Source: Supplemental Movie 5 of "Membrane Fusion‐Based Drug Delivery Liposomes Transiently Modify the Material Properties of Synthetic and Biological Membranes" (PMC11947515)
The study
The authors add positively charged liposomes to giant synthetic vesicles and to living human embryonic kidney (HEK) cells, and test how the liposomes interact with the membranes, whether they deliver cargo, and whether they affect the membranes they meet.

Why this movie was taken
It belongs to a series in which HEK cells are exposed to increasing liposome concentrations. Liposomes of DOTAP:DOPE (50:50 mole fraction) carry the lipid dye Bodipy C16 (green), which reports liposome lipid. The surrounding solution (300 mM sucrose) contains 10 µM sulforhodamine B (SRB, red), a water-soluble dye that does not cross intact membranes by itself and serves as a leakage marker. Single-panel confocal time-lapse at 37 °C; the printed clock runs from 0 to 1490 s over 150 frames, about 10 s apart. No scale bar is visible. By its caption the concentration is 100 µM total lipid, but the file numbering could also fit the otherwise similar 400 µM movie, so the concentration is not certain.

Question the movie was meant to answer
Where does the liposome dye go over time, and do cell shape and the plasma membrane's barrier to SRB change or stay the same?

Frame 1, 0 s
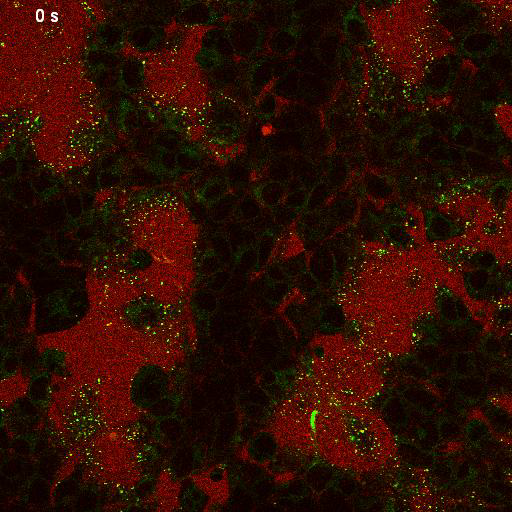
HEK293-type cells form a living barrier here: each plasma membrane, an anionic-leaning lipid bilayer, keeps water-soluble SRB in the medium unless it is breached or the dye is taken up by endocytosis. DOTAP gives the liposomes positive charge, so they should bind negatively charged lipids and surface sugars. DOPE favours the curved intermediates of membrane fusion. Bound liposomes could therefore stay attached, be endocytosed, or fuse and release their Bodipy-labelled lipid into cell membranes, and the experiment asks which occurs and whether the barrier survives.

At clock zero the barrier is intact in nearly all cells: SRB fills the open spaces and the narrow clefts between neighbours, while cell interiors exclude it. Liposomes have already met the cells, since Bodipy puncta gather on cells bordering open medium and are sparse deep within the packed islands, where the tight clefts probably limit access. Many puncta also carry SRB signal, which suggests that liposomes or their clusters bind this anionic dye. A weak Bodipy haze surrounds dark, probably nuclear, regions in many cells. It may be lipid dye already transferred to internal membranes, or autofluorescence; without a pre-liposome frame, the two cannot be separated.

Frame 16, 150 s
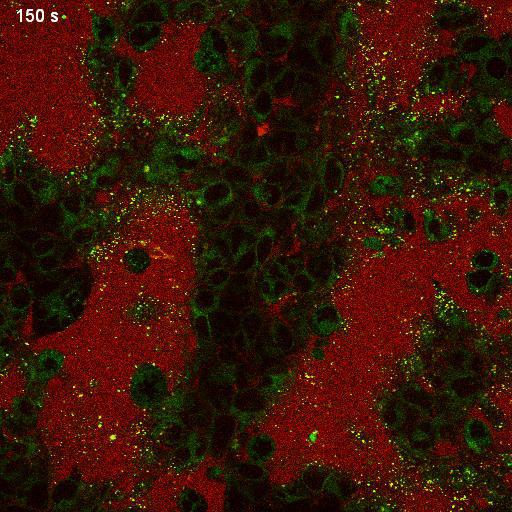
Bodipy-labelled lipid is building up inside the cells while their plasma membranes still hold back SRB. The cytoplasm brightens gradually around nuclei that stay dark, as expected for a lipid dye spreading through internal membranes. This includes cells deep in the packed islands, where few puncta are seen, so dye may be arriving by fusion, exchange of single dye molecules, or uptake of liposomes too small to resolve. The rise makes autofluorescence alone less likely for the earlier haze. A focus shift could contribute, but a large round cell in the open medium also brightens while keeping nearly the same outline.

Liposomes remain concentrated on medium-facing edges, in places as larger clusters, so binding continues alongside transfer.

SRB-filled medium now occupies places where thin, puncta-covered cells lay, and some clefts have narrowed. Cells may be retracting and rounding, or the plane may have moved above their flat bases; these frames cannot decide. Sharply outlined cells still exclude SRB, so there is no clear sign of leakage.

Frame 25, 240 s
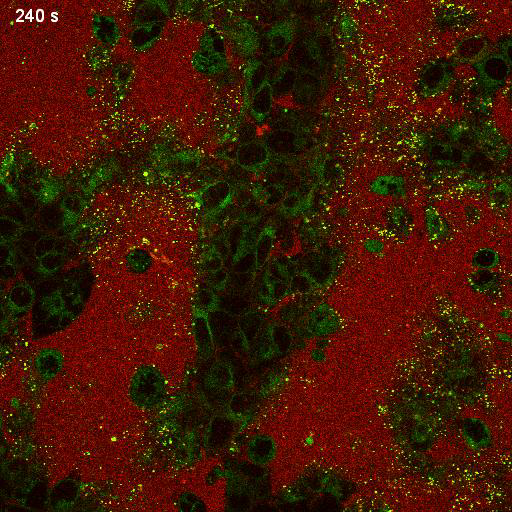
Most cells go on taking up Bodipy-labelled lipid while their barrier to SRB holds, but one cell is starting to leak. In the island near the upper right, a cell whose interior held about a fifth of the medium's SRB signal until 230 s reaches about two fifths at 240 s. SRB enters its cytoplasm first while the nucleus stays darker, and its Bodipy begins to fall. The outline is intact and the neighbours stay dark, so this fits a breach better than a focus change.

Elsewhere cytoplasm around dark nuclei is brighter across the central island, and isolated round cells brighten with little change in outline, so continued transfer is likely even though focus affects individual cells. Diffuse dye alongside persistent puncta suggests that some lipid is leaving the particles while many liposomes remain bound or trapped in vesicles.

In the island bordering the right-hand open medium, dark cell bodies and nuclei gradually give way to a carpet of SRB-positive puncta with SRB haze between them. Here outlines and nuclei fade together, so the optical section is probably grazing the cells' upper, liposome-coated surface, though local leakage there cannot be excluded. This favours a relative focus shift over retraction for the earlier loss of thin cells.

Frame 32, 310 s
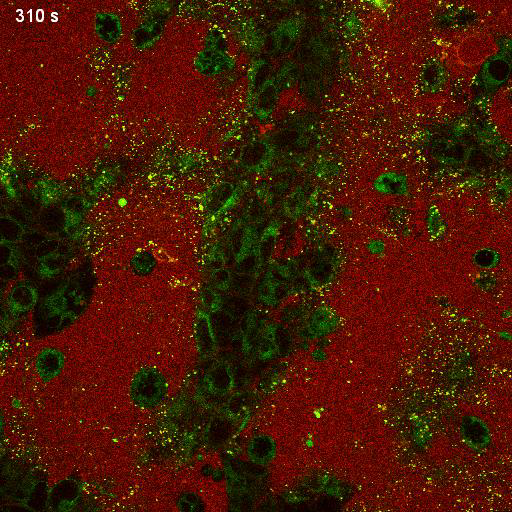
One cell's plasma-membrane barrier has failed completely. The cell near the upper right that began to admit SRB at 240 s is filled to the level of the medium by 260 s, nucleus included, and stays so to 310 s, while an oval outline persists. Unlike the earlier focus-related fading, this fits permeabilisation. The cell's diffuse Bodipy signal falls to about a quarter over the same 30 s, and SRB becomes brighter than the medium along the outline and in patches beside it, probably by binding exposed membranes, proteins or cationic lipid. The outline could be the cell edge or the nuclear envelope. The two cells touching it still exclude SRB around dark nuclei, so the failure is local. Liposome damage is plausible, but a cell already dying cannot be ruled out.

Most other cells still exclude SRB, and several isolated ones brighten modestly with Bodipy, so lipid transfer can proceed without obvious leakage. An SRB-filled space within the central island also enlarges, but it could be a widening cleft or another leaking cell. Elsewhere, cell bodies keep giving way to puncta, consistent with continuing focus shift.

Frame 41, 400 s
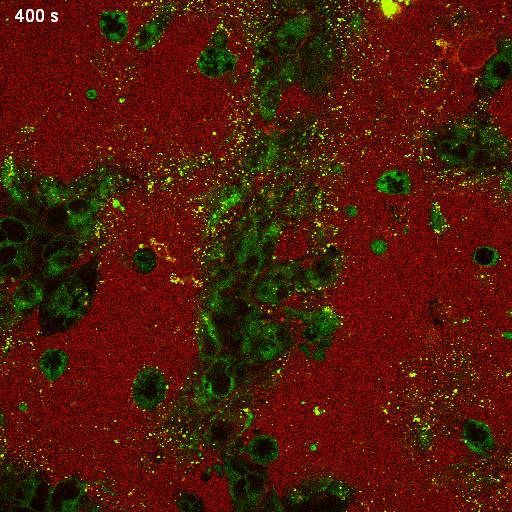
Most cells keep their SRB barrier while retaining liposome lipid, with no clear new permeabilisation. Isolated round cells and the large cell edging the left island still exclude SRB and hold Bodipy around dark nuclei. The cytoplasm of several central-island cells looks brighter and more continuous. This builds up smoothly, so it fits further lipid transfer, although SRB spreads over the island just as smoothly and nuclei fade under puncta, which shows the section still creeping toward the cell tops.

The leaked cell near the upper right remains SRB-filled within its SRB-rich outline, showing no resealing or dye clearance, and its neighbour on the far side from the central island still excludes SRB. The other neighbour fades into a cap of puncta, probably as the section leaves it. At the upper end of the central island a very bright, roughly cell-sized body, rich in Bodipy and SRB, comes into view and enlarges. It is probably a liposome aggregate or a dead cell coated in cationic lipid. The central island's SRB-filled space looks more uniformly filled but barely larger; cleft or leaking cell remains open.

At the central island's right edge, one cell now shows several rounded, Bodipy-positive lobes that exclude SRB. These are probably membrane blebs, a possible sign of stress, though smaller lobes were already present and the focal change may simply expose more of them.

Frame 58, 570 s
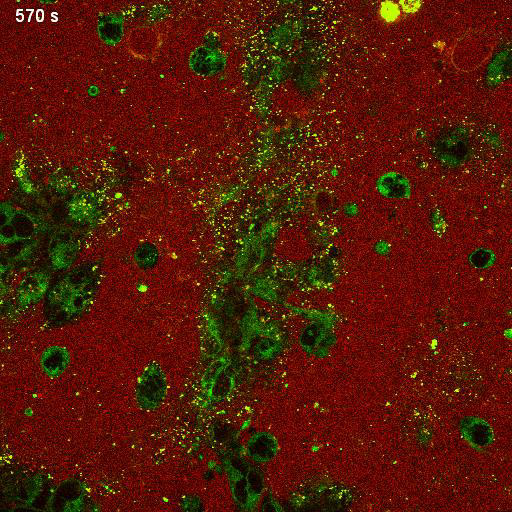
A second cell loses its barrier. Near the upper left, an elongated Bodipy-bright cell that excluded SRB at 400 s is replaced by 430 s by an SRB-filled oval with an SRB-rich rim and little diffuse Bodipy. This abrupt loss resembles the 310 s failure and persists to 570 s, as does the first leaked cell, so neither reseals. The round cell beside it stays sealed and brightens. Failure is therefore cell by cell, perhaps reflecting different liposome loads or prior health.

Within the central island, the SRB-filled space becomes larger and more oval, making a leaking cell more plausible, though no rim like those of the other two is clear.

Most isolated cells still exclude SRB while holding Bodipy around dark nuclei. The large left-island cell, also sealed, loses its pointed tip and shows clearer dark round inclusions, possibly vacuoles; rounding or a focus shift could explain both. The lobed cell now looks more compact, with a visible nucleus, so progressive blebbing is not supported.

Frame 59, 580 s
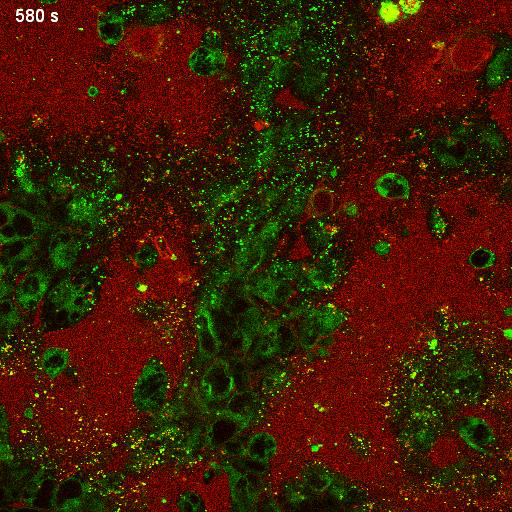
The cells probably changed little in these 10 s. The optical section has most likely dropped suddenly towards their attached bases, because broad, SRB-excluding cell bodies reappear across both islands and at lower right at once, far faster than HEK cells can spread. This supports focus drift, rather than widespread retraction, for much of the earlier loss of thin cells. It also shows that many flat cells remain sealed.

The central island's SRB-filled space is now a narrow wedge between sealed cells, so it was probably medium above a cleft; I withdraw the suggestion of a leaking cell.

Liposomes over the upper central island seem to have lost their SRB, but that is not biological. The jump fell within the exposure: SRB shows the new depth everywhere, whereas Bodipy in the upper half still shows the old one. Puncta overlap cannot be judged here.

Both leaked cells remain SRB-filled. A round body at the central island's right edge now has a clear SRB-rich rim and almost no Bodipy, and its interior holds a little over half of the medium's SRB, well above sealed cells. It may be a third damaged cell, but it was already faintly visible by 560 s, so the start of its failure cannot be timed.

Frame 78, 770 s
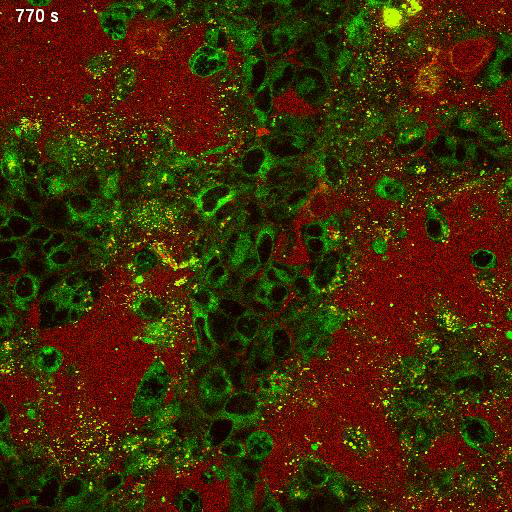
Most cells remain sealed and go on gaining liposome lipid on internal membranes. Across both islands and among isolated cells, Bodipy surrounds nuclei that exclude SRB, though amounts differ between neighbours. These profiles appear at 590 s, when the Bodipy image reaches the depth SRB had already shown, so their sudden clarity is not a burst of uptake. From there to 770 s, with depth fairly steady, Bodipy still rises by roughly a tenth in most of the field's sealed cells while the medium's background does not, which fits slow continuing transfer. Puncta clearly carry SRB as well as Bodipy.

The suspected third damaged cell, at the central island's right edge, takes up more SRB: its interior climbs from about 65% of the medium's signal to above 80%, and SRB now surrounds the rimmed oval too. This strengthens the case for leakage, apparently slower than the first two failures; the rim may be its nuclear envelope. Beside the first leaked cell a granular Bodipy- and SRB-positive patch becomes denser. It lies where a sealed cell with a dark nucleus sat at 310 s, so that neighbour has probably failed too, at a time hidden by focus.

Between the islands, a cell with a dark nucleus loses some cytoplasmic Bodipy and gains faint SRB haze after 710 s. Its neighbours barely change, so early leakage is possible, but a small vertical movement could look similar.

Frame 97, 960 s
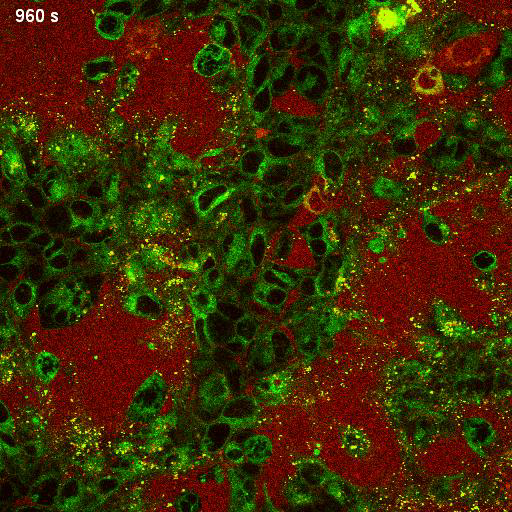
Damaged cells still fail to recover while most neighbours keep their barrier and hold slowly increasing Bodipy-labelled lipid around SRB-free nuclei. In the first leaked cell, the rimmed oval now lies inside a larger SRB-rich body, so the rim is probably the nuclear envelope and SRB is binding the exposed cytoplasm. Beside it, the granular patch gradually resolves into a closed Bodipy- and SRB-positive ring around an SRB-filled centre. It sits where a sealed cell was seen at 310 s, so it is probably that cell, now dead and coated with cationic lipid. The suspected third damaged cell, its interior now close to the medium in SRB, develops a similar, more compact ring, possibly a shrinking nucleus.

A slow downward focus drift probably contributes: over the same interval, puncta near the upper left give way to a cell profile, and a hazy cell between the islands regains a sharply dark nucleus. That weakens my suggestion of early leakage there. A rounded SRB-filled area in the right-hand island, clear from about 900 s, could be another leaking cell or a cleft.

The large left cell's inclusions remain largely SRB-free, so they are unlikely to be freshly engulfed medium.

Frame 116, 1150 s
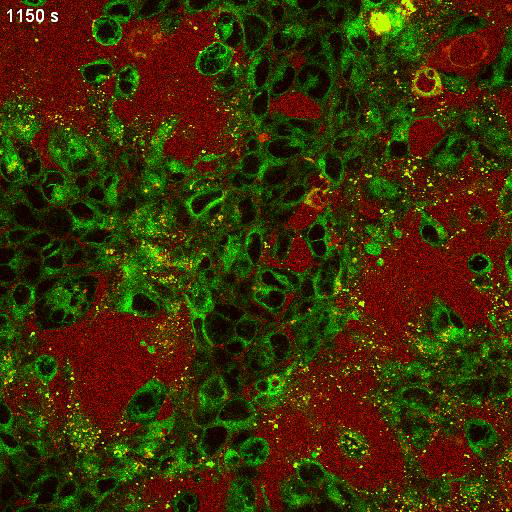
Most cells keep their SRB barrier over these three minutes, with no clear new permeabilisation, while their internal Bodipy creeps up by several per cent. Sealed profiles with dark nuclei emerge gradually at the upper left, along the right edge and beside the right-hand open medium, some where puncta lay before. Slow downward focus drift probably brings these cells into view, so they show more intact cells rather than recovery, and it may account for part of the Bodipy rise.

The first leaked cell's rim now encloses a larger, smoother oval within a broad SRB-filled body. This fits a nuclear envelope still standing after the plasma membrane failed, though the lower section may account for its larger outline. The liposome-lipid-coated ring beside it keeps an SRB-filled centre, while the first cell's other neighbours still exclude SRB. The third damaged cell's ring becomes more broken and lobed, perhaps through nuclear collapse or the focus change.

The SRB-filled area in the right-hand island grows by roughly a third but lacks the rim and SRB-binding cytoplasm of the leaked cells, so a medium-filled gap now seems likelier.

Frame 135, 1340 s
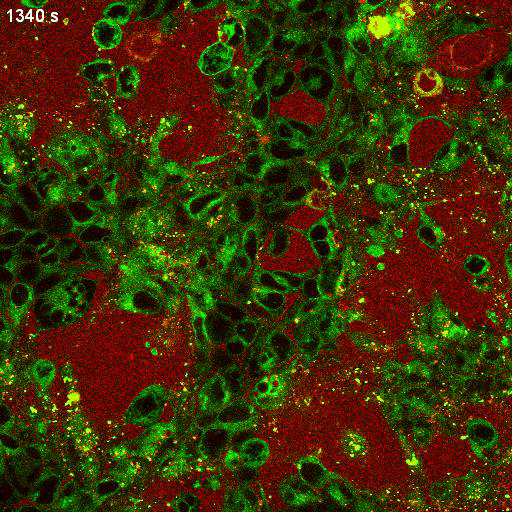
Most cells still exclude SRB with no clear new permeabilisation, and Bodipy around their dark nuclei keeps rising, by several per cent across most of the field. This slow gain continues while focus appears to reverse, so lipid transfer is the likelier cause. The leaked cells do not recover, and the sealed cells beside the first one still exclude SRB.

The slow focus drift has probably turned upward. Beside the right-hand open medium a small cell profile fades, while at lower right nuclei give way to puncta, as expected near cell tops. This could also widen the SRB-filled clefts, and several grow gradually, including one around a still-dark cell at the central island's right edge. That cleft and the rounded gap in the right-hand island, however, enlarged during both the presumed downward and upward drift, so their neighbours may really be pulling apart, perhaps through rounding or weakened adhesion.

Large Bodipy- and SRB-positive clusters appear along the lower left and lower right cell margins, probably liposome aggregates settling or coming into focus. A Bodipy-rich cell at the central island's lower edge shows small SRB-containing rounds, possibly endocytic compartments or pockets of medium between blebs.

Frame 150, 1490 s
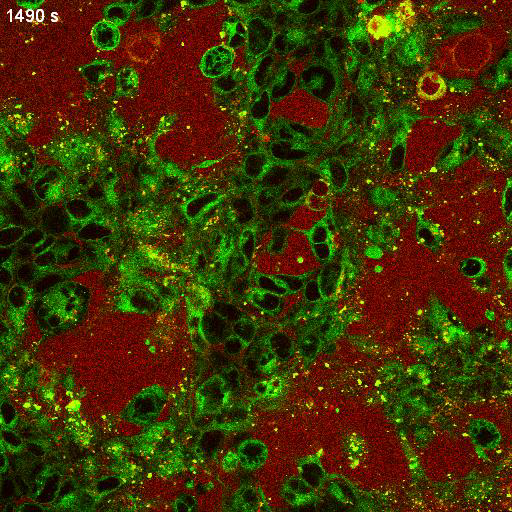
Another cell loses its barrier at the very end. Beside the open medium below the left island, a small round Bodipy-rich cell excludes SRB until 1460 s; by 1470 s SRB has filled it, nucleus included, while its Bodipy-bright outline still stands. By 1480 s most of that Bodipy is gone and an SRB-rich patch remains to 1490 s. SRB inside a persisting outline shows a breach rather than detachment or focus loss. The sealed cell across the gap barely changes, so failure is again local. Bright liposome clusters adjoin this cell, which makes liposome damage plausible but does not prove it.

At the gap's upper right, a rounded body with an SRB-tinged centre emerges, then clouds over with Bodipy; it could be a leaking cell or a liposome-coated cell top.

The first leaked cell keeps a rim of similar size, though its surrounding body blurs. The third damaged cell now resembles two stacked rings, perhaps a lobed nucleus. The right-hand gap grows by about half over this interval, and medium opens beside the large left cell, which stays sealed with SRB-free inclusions. Neighbours are therefore probably separating, although upward drift adds to the effect.

Most cells finish sealed, with Bodipy around SRB-free nuclei and still slightly rising, so lipid transfer can occur without general leakage. Without untreated cells in this movie, the scattered failures cannot be firmly attributed to liposomes.

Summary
HEK cells act as sealed compartments whose plasma membranes keep SRB outside, while cationic liposomes bind their surfaces and pass lipid dye inward. At 0 s liposomes already cluster on medium-facing cells, and intracellular Bodipy is weak. By 150-310 s Bodipy brightens around dark nuclei in most cells, including isolated round cells that barely change outline, so dye is reaching internal membranes. Transfer may occur by fusion, endocytosis or exchange of single dye molecules; the movie cannot separate these. After a focus jump between 570 and 590 s, Bodipy in sealed cells keeps climbing slowly, by about 40% to 1490 s, without a rise in the medium.

Barrier failure is confined to single cells. Three failures are abrupt: one near the upper right (starting at 240 s, complete by 260 s), one near the upper left (410-430 s) and a small round cell below the left island (1460-1470 s). A third damaged cell at the central island's right edge fills more slowly from about 560 s. Another, beside the first, probably failed between 310 and 590 s, hidden by focus. None visibly reseals. Most other cells finish sealed, with Bodipy around SRB-free nuclei.

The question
The movie answers partly. Bodipy goes from surface-bound liposomes into the cytoplasm, probably onto internal membranes, and stays out of nuclei (0, 310, 960 and 1490 s). Many liposomes remain as puncta or clusters.

The barrier holds in most cells throughout, clearest at 960 and 1490 s. A few cells fail. In the paper's untreated movie no comparable sudden filling is apparent over about 33 minutes, which makes a liposome effect more plausible, but one other field and an uncertain concentration do not settle it.

Shape is least well answered. The apparent early retraction largely follows focus, as the return of flat cells at 580 s shows. Later, gaps within the islands widen through both directions of drift (770-1490 s), so some neighbours probably separate. Gaps also widen between untreated cells, so this need not come from liposomes.

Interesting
1. Leaked cells lose diffuse Bodipy within 10-30 s of SRB entry (240, 420 and 1480 s), although a firmly membrane-anchored dye should largely remain. Some dye may be loosely held and escape, since Bodipy FL C16 is a labelled palmitate (PMC7794847), if that is the form used here. Alternatively, SRB may quench it by energy transfer. In the last cell SRB is inside while Bodipy still looks normal (1470 s), but Bodipy appears to be recorded before SRB in each frame, so that order proves little. The loss is fairly certain, the cause is not. Bleaching SRB, or using an SRB-free medium with a spectrally distant death marker, would separate them.

2. In the first two leaked cells SRB labels an oval rim, and in the first the rim lies inside a larger SRB-rich body at 960 s. The nuclear envelope probably outlasts the plasma membrane, perhaps with SRB binding exposed protein or cationic lipid. I am moderately sure; a nuclear-envelope marker and a liposome-free permeabilised control would test it.

3. The large cell edging the left island holds round inclusions that exclude both dyes yet stays sealed. They may be vacuoles from earlier stress or swollen endosomes. They are real structures, but a link to liposomes is a guess. Lysosome and nuclear stains, with z-stacks started before liposome addition, would help.

